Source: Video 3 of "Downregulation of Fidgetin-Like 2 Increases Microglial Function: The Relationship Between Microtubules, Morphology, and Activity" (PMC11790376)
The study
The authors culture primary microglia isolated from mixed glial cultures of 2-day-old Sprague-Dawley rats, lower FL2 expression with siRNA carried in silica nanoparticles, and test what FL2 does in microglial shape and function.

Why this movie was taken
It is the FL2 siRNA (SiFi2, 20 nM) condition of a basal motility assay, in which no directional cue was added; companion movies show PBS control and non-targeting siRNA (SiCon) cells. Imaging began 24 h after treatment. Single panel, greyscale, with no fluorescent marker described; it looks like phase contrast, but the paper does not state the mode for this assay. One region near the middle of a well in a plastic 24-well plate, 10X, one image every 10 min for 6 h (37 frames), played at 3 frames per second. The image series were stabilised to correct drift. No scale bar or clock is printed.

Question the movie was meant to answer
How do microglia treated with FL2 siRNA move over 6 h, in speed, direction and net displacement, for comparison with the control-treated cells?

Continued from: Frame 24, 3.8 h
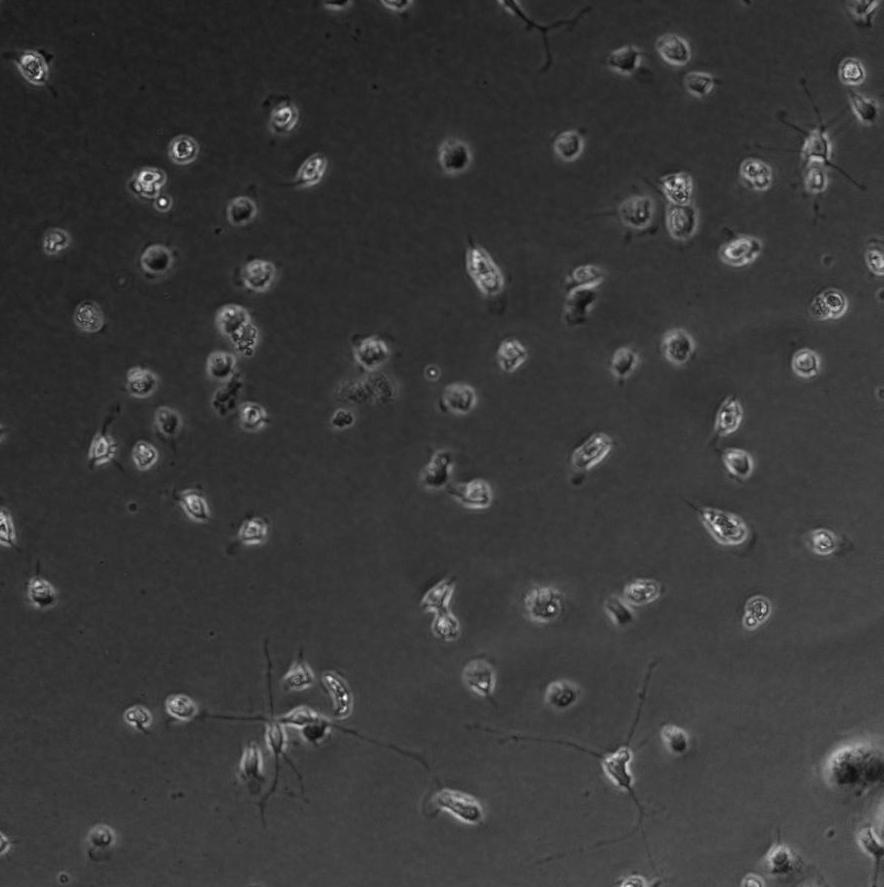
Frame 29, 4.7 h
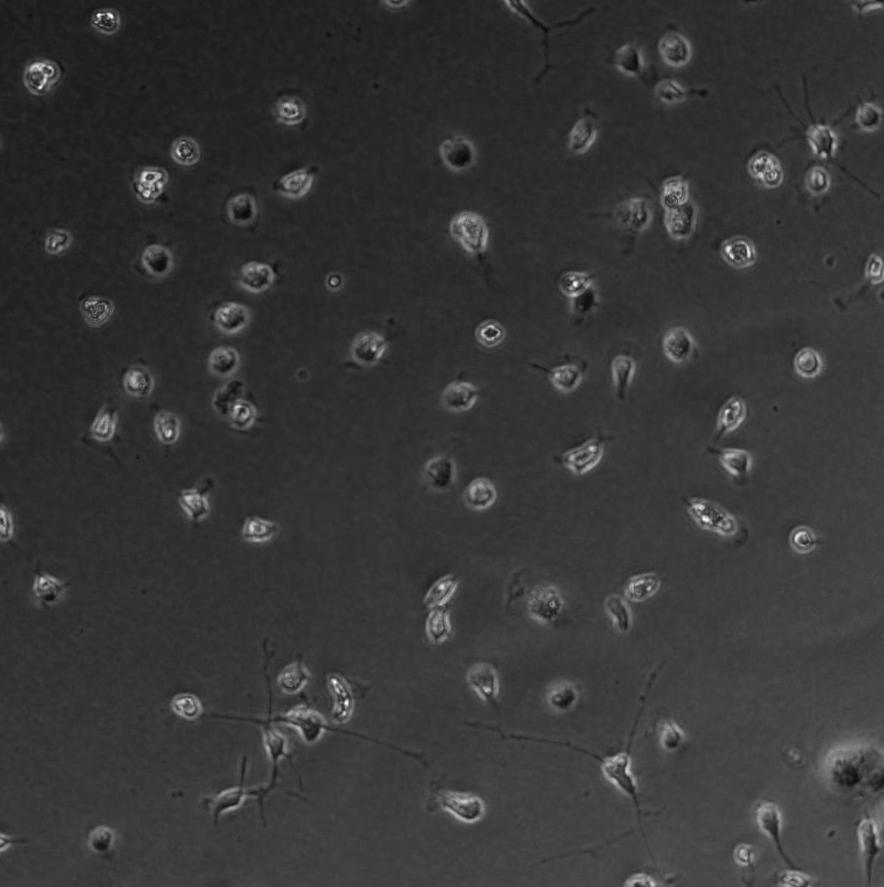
One microglia near the middle now goes through a full crawling sequence. It first probes with a short process, spreads a flat extension at about 4.3 h, then shifts its body more than a body length that way, leaving a thin tail. This order fits actin-driven protrusion and adhesion preceding actomyosin hauling. A bright, round, probably loose cell lands near its old position and could be confused with it in tracking.

The upper-middle microglia reverses again: between 4.2 and 4.3 h its pointed rear gives way to a broadening front, and a tail forms opposite. The large granular cell on the right again shuttles and gains little net displacement.

Contacts also change. The middle pair lose their connecting process and round up, while a neighbour below the left long-process cell abruptly extends thin processes, one reaching the arbor. Two granular patches vanish within 10 minutes, supporting loose debris. Another microglia edges onto the persistent clump, whose visible dark area falls by roughly a third; covering alone could do this, so uptake remains unproven.

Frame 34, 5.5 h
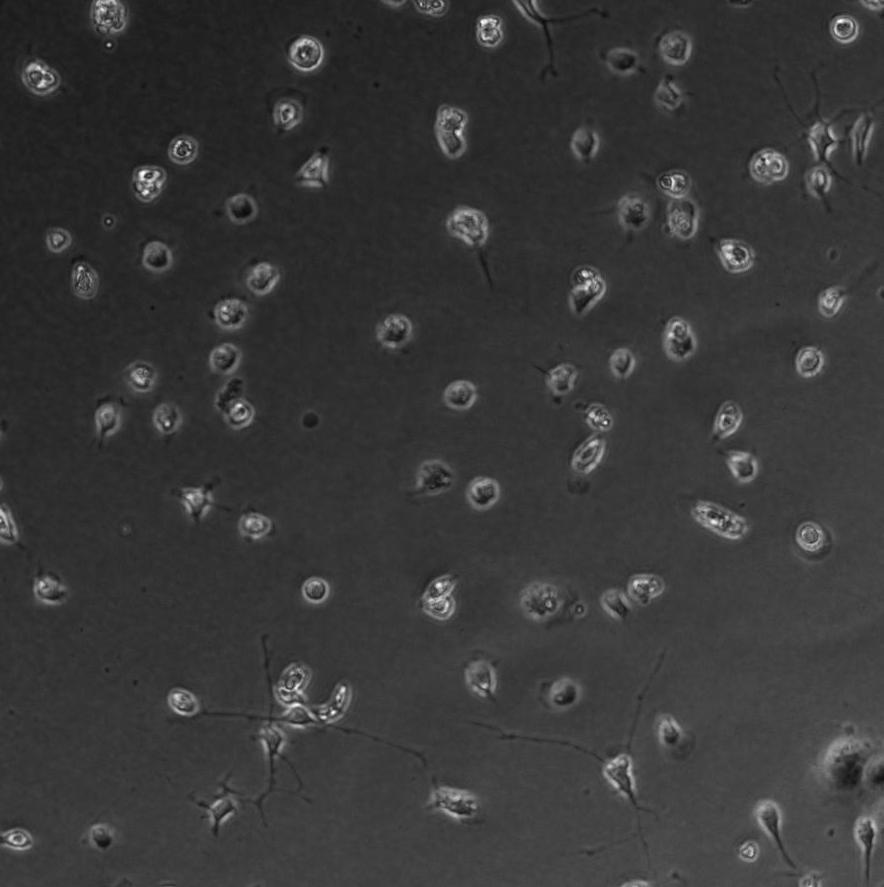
Out-and-back crawling is a habit in the tailed microglia at the left, not a single event. It moves about a body length away by 5.0 h, with a process pointing back, then reverses and is almost at its starting point by 5.5 h, its tail now on the other end, as in its earlier trips along much the same path. Its endpoints alone would hide most of that path.

Near the right edge, another cell instead follows the process it had already extended, moving more than a body length, mostly between 4.8 and 5.2 h, and leaving a thin tail before slowing. This fits front adhesion followed by actomyosin hauling. The central tailed microglia keeps a long tail but hardly advances, so a polarised shape does not guarantee traction.

Below the left long-process cell, the neighbour withdraws its link to the arbor within about 20 minutes and later becomes stellate, while the main branches persist. The pair at the lower spindle cell swivels without separating. The persistent granular clump looks paler and smaller while a microglia sits against it. This is compatible with uptake, but also with covering or slow break-up.

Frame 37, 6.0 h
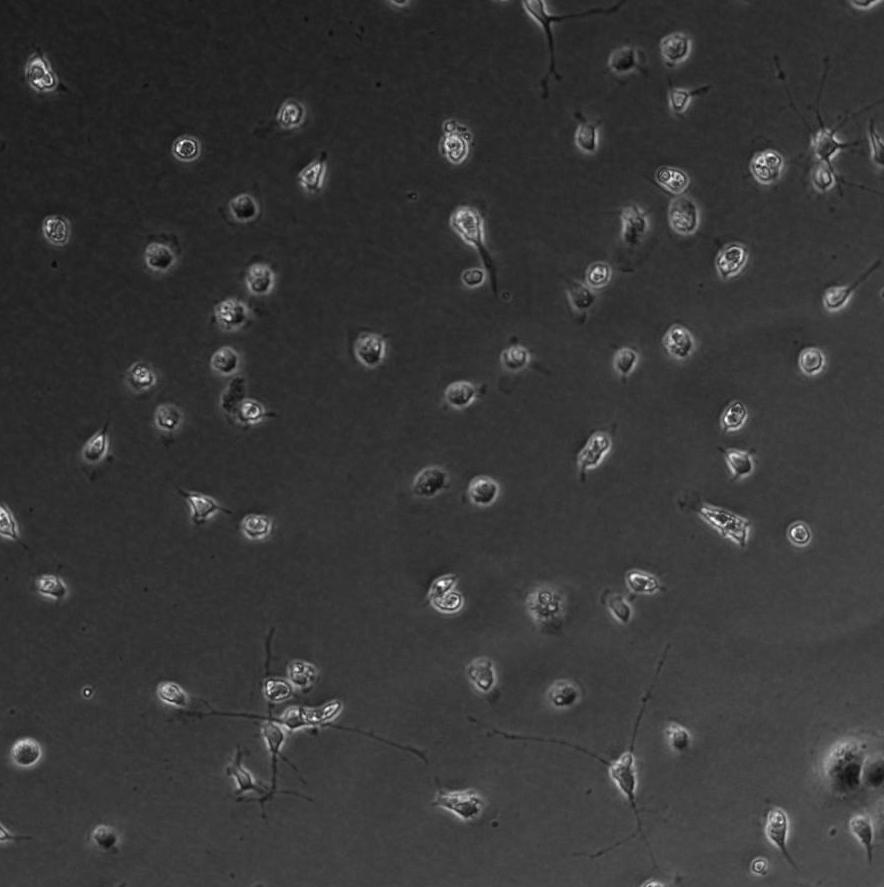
At the end of the movie, the microglia still reach, haul and reverse without a shared heading. Near the middle, the cell that crawled away after 4.3 h lengthens a thin process over 10 minutes, jumps more than a body length toward it in the next 10, then stalls with a new process behind, almost exactly where it had set out. This again fits front adhesion followed by actomyosin contraction. The left tailed cell reverses once more, moving about a body length toward its former tail, mostly in the last 10 minutes. The central tailed cell tapers into its tail but stays put, probably held by adhesion. In the upper left, a round granular cell moves about a body length onto a small bright neighbour, which is then no longer seen; it could have been engulfed or dislodged.

The stellate neighbour creeps back against the left arbor, whose main branches persist while contacting cells rearrange along them. The microglia beside the clump extends away from it and exposes no recovered debris: the clump stays smaller and paler than when it arrived, so partial uptake is possible but not shown.

Overall, these FL2 siRNA-treated cells move in bursts with frequent turns, so path length often exceeds net displacement. About 70% of the cells that could be followed almost throughout never got more than a body length from where they began. Whether FL2 loss changed speed or persistence requires the control tracks.

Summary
Microglia crawl by extending an actin-rich front, gripping the substrate and pulling in the rear, while microtubules support processes and help regulate adhesion and polarity. These cells began as a mix of compact, spindle-shaped and long-process forms. Until about 0.5 h most reshaped in place, though one cell had already crawled more than a body length. From 0.8 h more carried their bodies forward, and reversals began early: a tailed cell on the left had gone out and back by 0.8 h, and others turned back by 1.5 h. Bursts exceeded a body length in 10 minutes at 2.3, 2.7 and 5.8 h, and between 2.7 and 3.0 h one cell pulled itself along a process it had already extended, probably by actomyosin contraction. Cells kept pausing, repolarising and retracing their paths to 6.0 h, while most compact cells hardly left their starting positions. The two lower long-process cells kept their bodies nearly fixed as branches remodelled and neighbours moved along them. Some cells became granular or suddenly refractile, probably dying or loosening, and several vanished where a microglia touched them. Engulfment was never established, because loose cells also vanish without any contact.

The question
The movie answers partly. Speed is intermittent: pauses alternate with moves of a body length or more in 10 minutes. Headings are not shared, as expected without a cue, and reversals are frequent. Net displacement is usually small: of 54 cells that could be followed almost throughout, 38 never got more than a body length from their start, and the median end-to-end displacement was about a third of a body length. The left tailed cell covered roughly 16 body lengths and finished about one from its start. A few cells do get far: one travelled more than four body lengths between 0.8 and 2.5 h.

The PBS and SiCon movies show the same stop-and-go crawling, tails and reversals. Followed the same way, 30% of cells here ever got more than a body length from their start, against 20% with PBS and 24% with SiCon, and the typical 10-minute step was similar in all three, about a tenth of a body length. Net displacement was larger here than with PBS but not clearly different from SiCon, and the two controls differed from each other. One field per condition, automatic tracking that favours easy-to-follow cells, and no knockdown readout cannot show what FL2 loss changed. That needs calibrated tracks from many fields, and 10-minute sampling can miss brief turns.

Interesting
1. Some cells shuttle instead of wandering. The left tailed cell turned back at about 0.5-0.7, 1.7, 3.5 and 5.0 h, keeping to much the same path, and a middle cell left after 4.3 h and returned to its old spot at 5.8 h. A retained tail may keep adhesions and microtubules that make it a ready second front, or the path itself may be more adhesive. The shuttling is clear; the mechanism is a guess. Image tubulin and paxillin at short intervals, and cut tails with a laser.

2. Compact cells vanish where microglia reach them. Two turned refractile by 2.3 h and were gone after contact (2.8-3.2 h); neither microglia grew in outline, and neither neighbour lay underneath once they drew back (by 3.8 h). A settled debris clump also lost about half its dark area as a microglia sat on its edge (4.2-6.0 h). This could be clearance or detachment. In zebrafish, microglia whose microtubules are depolymerised stop using branches and migrate onto dying neurons instead (PMC9674339), so how they capture targets is worth testing here. Label dying cells with a pH-sensitive dye and count uptake against controls.

3. Long, branched processes become more prominent: a cell at the top edge brings a growing arbor into view from 2.3 to 6.0 h, and one in the upper-right cluster shows longer processes by 3.8 h. This could be slow ramification or another glial type. The change is clear, though part of the top-edge change may be cell movement; identity is unknown. Stain afterwards for IBA1, GFAP and OLIG2, and compare arbor growth with controls.

